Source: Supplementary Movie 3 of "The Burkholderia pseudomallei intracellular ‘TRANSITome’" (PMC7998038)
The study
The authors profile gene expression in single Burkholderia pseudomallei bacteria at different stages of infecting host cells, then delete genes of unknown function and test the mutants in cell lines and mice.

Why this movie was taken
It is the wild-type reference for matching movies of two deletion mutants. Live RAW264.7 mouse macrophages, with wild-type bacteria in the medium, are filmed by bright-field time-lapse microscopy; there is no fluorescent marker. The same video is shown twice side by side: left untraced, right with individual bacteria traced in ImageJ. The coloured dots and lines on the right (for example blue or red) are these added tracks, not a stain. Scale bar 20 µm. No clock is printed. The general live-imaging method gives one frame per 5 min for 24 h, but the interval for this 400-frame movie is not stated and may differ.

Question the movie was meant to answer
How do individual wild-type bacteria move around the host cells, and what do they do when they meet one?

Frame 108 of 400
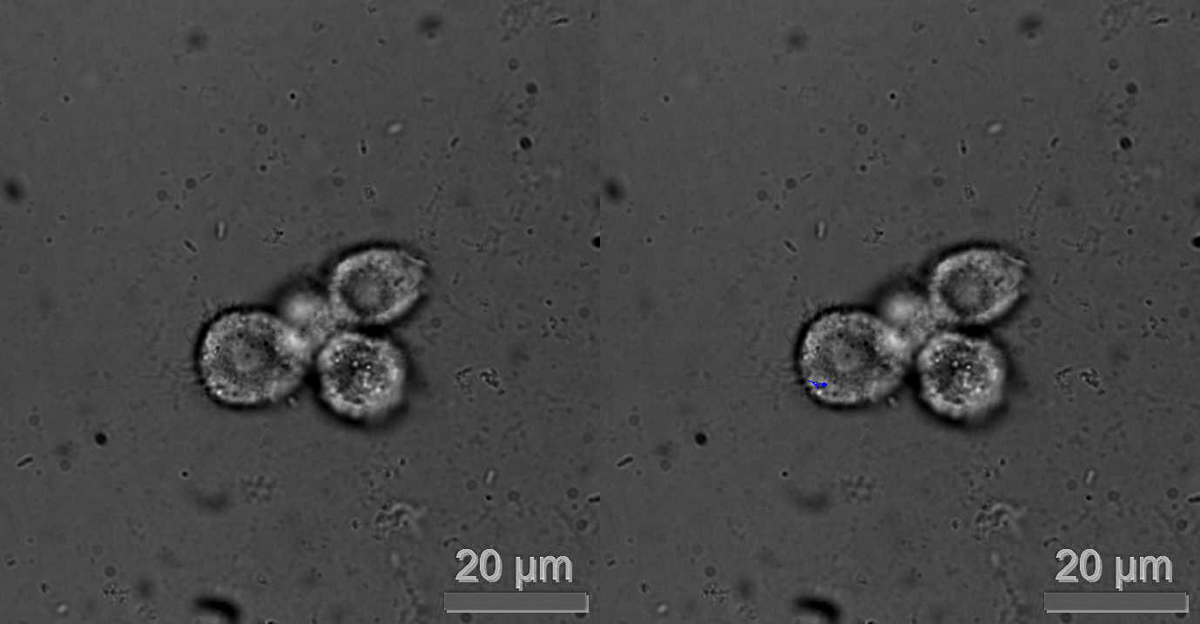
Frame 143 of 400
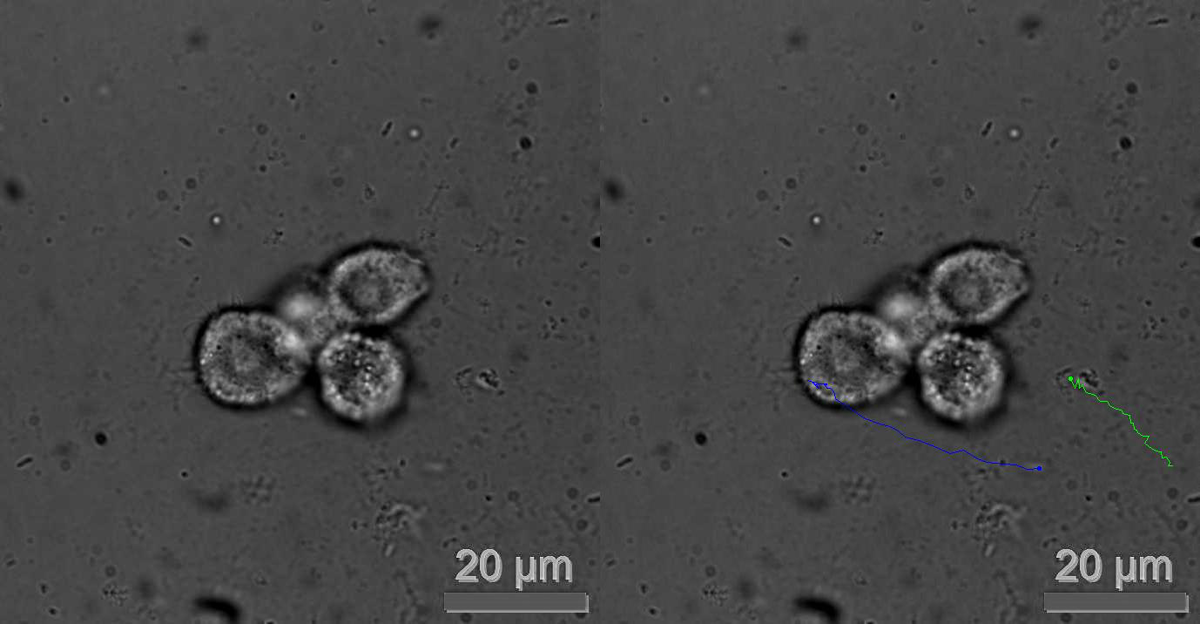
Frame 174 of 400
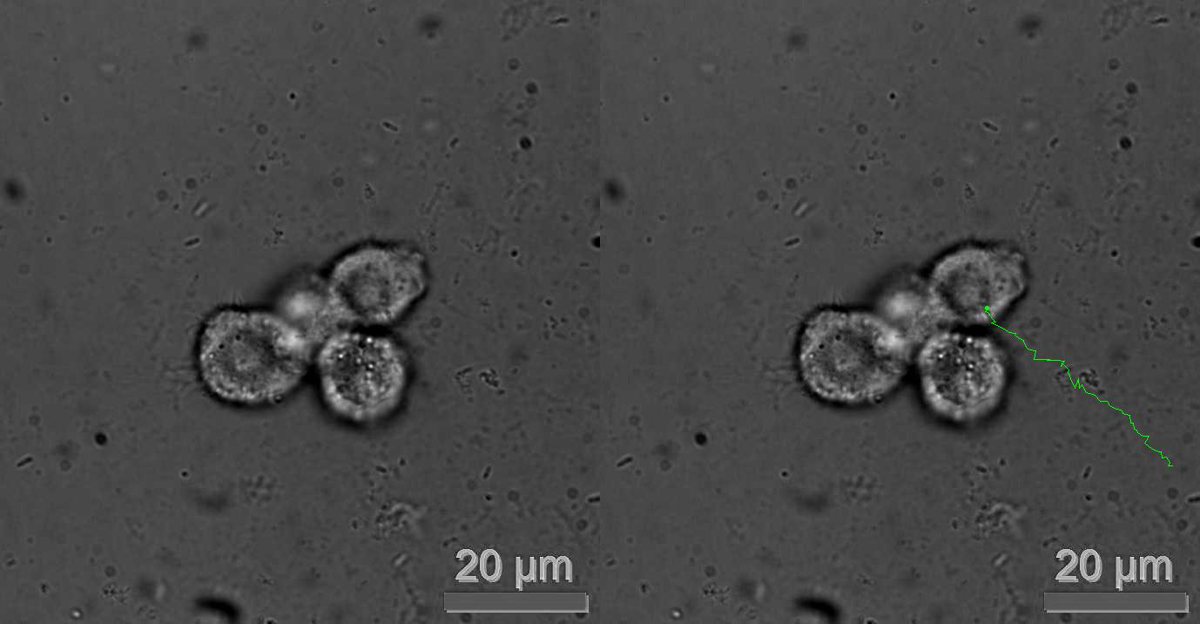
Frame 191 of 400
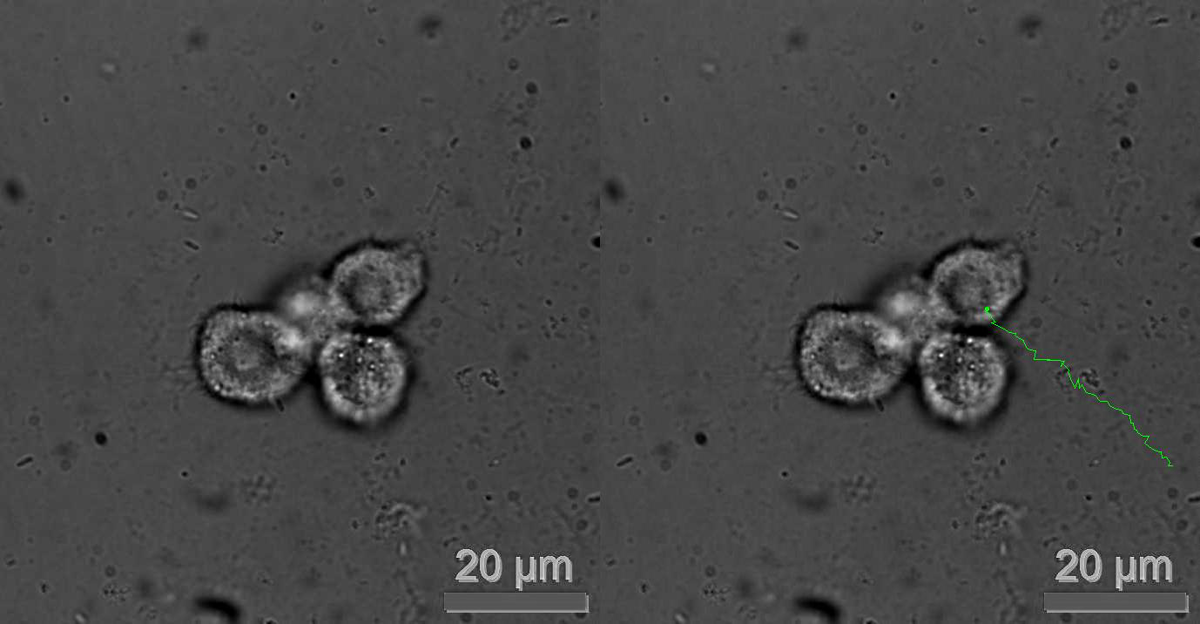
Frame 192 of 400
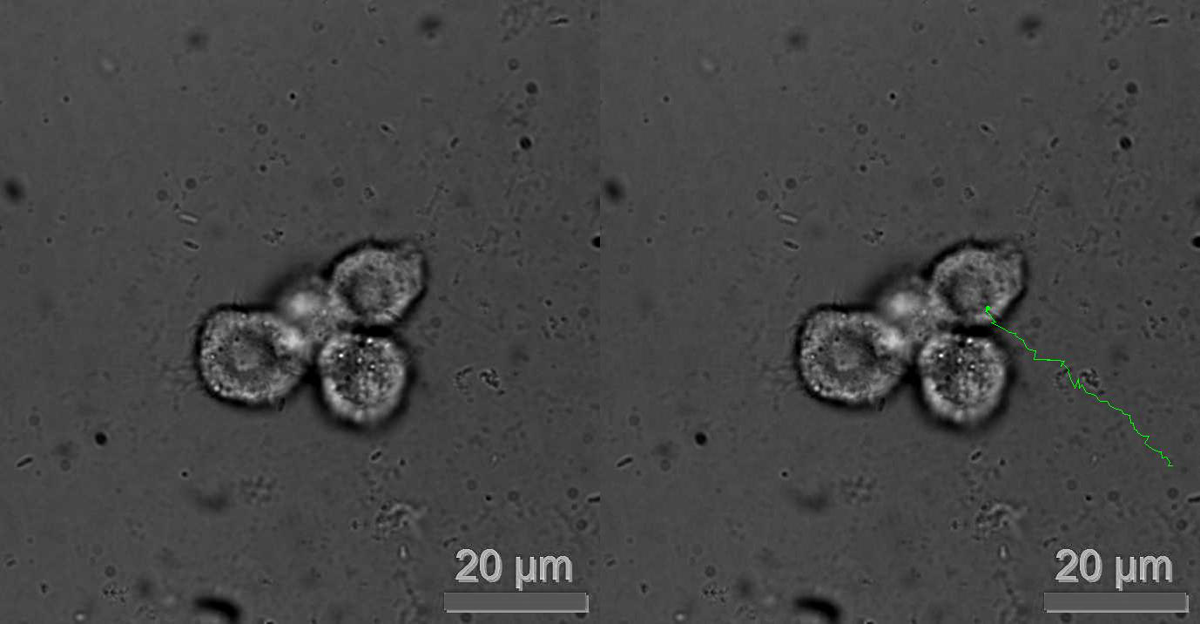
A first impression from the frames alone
A bacterium held at the host margin for over 100 frames leaves abruptly on a fast, nearly straight path. Seen: the marker stays within a few micrometres of the margin from frame 1 to about 127. The rod then lies just outside the cell, and by 143 the trace runs about 32 µm away at about 2 µm per frame, with no slow phase. Inference: a bacterium that had shed or stopped its flagellum should not leave at full speed. The motor may therefore have stayed assembled, perhaps running, while an adhesin or steric hold pinned the body. A host-side loosening or a motor restart would look the same. Whether contact is a commitment to uptake or a reversible sampling state matters for interpreting the mutants.

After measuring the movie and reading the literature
Bacterium pauses at a macrophage, then swims away
One of four traced Burkholderia pseudomallei bacteria turned and slid out from a mouse macrophage's outline after a pause, then left at the speed of the film's fastest swimmers, much like the stops and take-offs already measured for Salmonella.

Bacteria hunting for a host cell must stop to be taken up; does stopping commit them? What decides the mechanism could not be tested here: no flagella are visible, depth is unresolved, no motor mutants were filmed and the frame interval is unknown. The count is small: of 4 traced wild-type bacteria, 2 leave after contact and only 1 leaves fast.

That departure is real. After subtracting the later background, a single dark rod is clear in frames 115-126. It rotates at 127, straddles the cell rim at 128 and is gone at 129, when a bright rod appears free just beyond. No second bacterium crosses the cell and none stays behind. The free rod travels 30 µm at 1.83 µm per frame, nearly straight, while 11 of 12 other tracked objects hardly drift. It was not flow.

Several measurements limit the claim. The rod lies inside the cell's projected outline, not outside. Slow sliding and a two-frame turn precede exit, so 'no slow phase' holds only once it is free. The first step, 5.1 µm, is larger than any later one. The marker stays within 3 µm from frame 2 to 126, but I can follow the rod itself only from about frame 97; granules hide it in 30-95. Its speed matches the fast minority: 4 of 16 automatic swimmer tracks reach 1.67-2.28 µm per frame, and one of those may be the same bacterium. The green bacterium left after about 80 frames at only about 0.8 µm per frame. A crude frame-difference test missed the departure.

The jitter of non-swimming objects suggests a fraction of a second per frame, if their diffusion is normal. The stay is then probably under a minute.

The best explanation is reversible stopping followed by take-off. A retained flagellum is a reasonable inference. Whether it turned during the hold, and whether adhesin or geometry held the body, is unknown.

The paper says wild type 'remains in contact for an extended period' and the mutants for a limited one. It draws this departing track without discussing it in the passages found. Fig. 2 gives bulk attachment only; the supplementary figure images were not viewed. Both mutant movies show shorter stays, but scale and interval are uncalibrated.

Salmonella stops at rounded cells and takes off again, and its contact times on this macrophage line have been measured. This is one new example of a known behaviour, in another pathogen.

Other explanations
1. A passing swimmer and a trace that jumps. Against: the held rod rotates, straddles the rim and vanishes just as the free one appears, with no incomer and no leftover. For: the unusually large 5.1 µm step at 128-129, and the change from dark to bright. About 0.1 at departure; about 0.3 that the identity before about frame 97 is wrong.

2. Steric trapping rather than an adhesin. For: the rod slides and turns before leaving, and green leaves through a junction. Not separable here; about even with weak adhesion.

3. Motor restart against continuous rotation. Cannot tell; no flagella imaged and frames too slow.

4. Host ejection or escape of an intracellular bacterium. Against: unchanged rim, and directed travel for >30 µm. Depth is unresolved. About 0.05.

5. Flow or drift. Against: 11 of 12 other objects nearly still, registration under 0.5 px. About 0.01.

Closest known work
Nearest: PMC4275903 (opened, passages). Salmonella on RAW264.7 macrophages, imaged every 753 ms, contact durations measured in wild type and motility mutants; most contacts are transient and under 10 s, and infection needs more than 10 s. Same host line, same question, far larger counts. Differs: species, and I saw no post-release speed in the passages read.

PMC3406100 (opened, passages): Salmonella on HeLa shows landing, near-surface swimming, 'stopping' and 'take off'. Stopping is frequent at rounded cells, independent of TTSS-1 and type 1 fimbriae, and over 98% of stopped bacteria wash off. Same: stop at a rounded cell, then leave. Differs: species, host cell and speed (about 30 µm/s).

PMC8805028 (opened, passages): Salmonella on human enteroid epithelium, about 3% detach; Giardia pausing while its flagella keep moving, an analogue of 'held with the motor running'.

PMC9325389 (opened, passages): reversible adhesin- and flagellum-mediated binding before docking.

PMC5491521 (abstract only): reversible tethers on inert surfaces.

What is left as new: one example in B. pseudomallei of a pause at a macrophage followed by fast departure.

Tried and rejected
Frame-to-frame change in a window around the rod, with two control windows in the same cell, gave no outlier at departure. This went against me; the measure is coarse, and background subtraction in the same call shows the rod plainly. Automatic dot finding for green and cyan was confused by scribbled line segments (checks and partly 19); a check was used for green. The fast exit was not repeated by green, which left at about 0.8 µm/frame. Only 4 of 16 automatic swimmer tracks are as fast as blue, one of which may be blue itself. Identity in frames 30-95 could not be established. Duplication, drift and flow were tested and rejected.

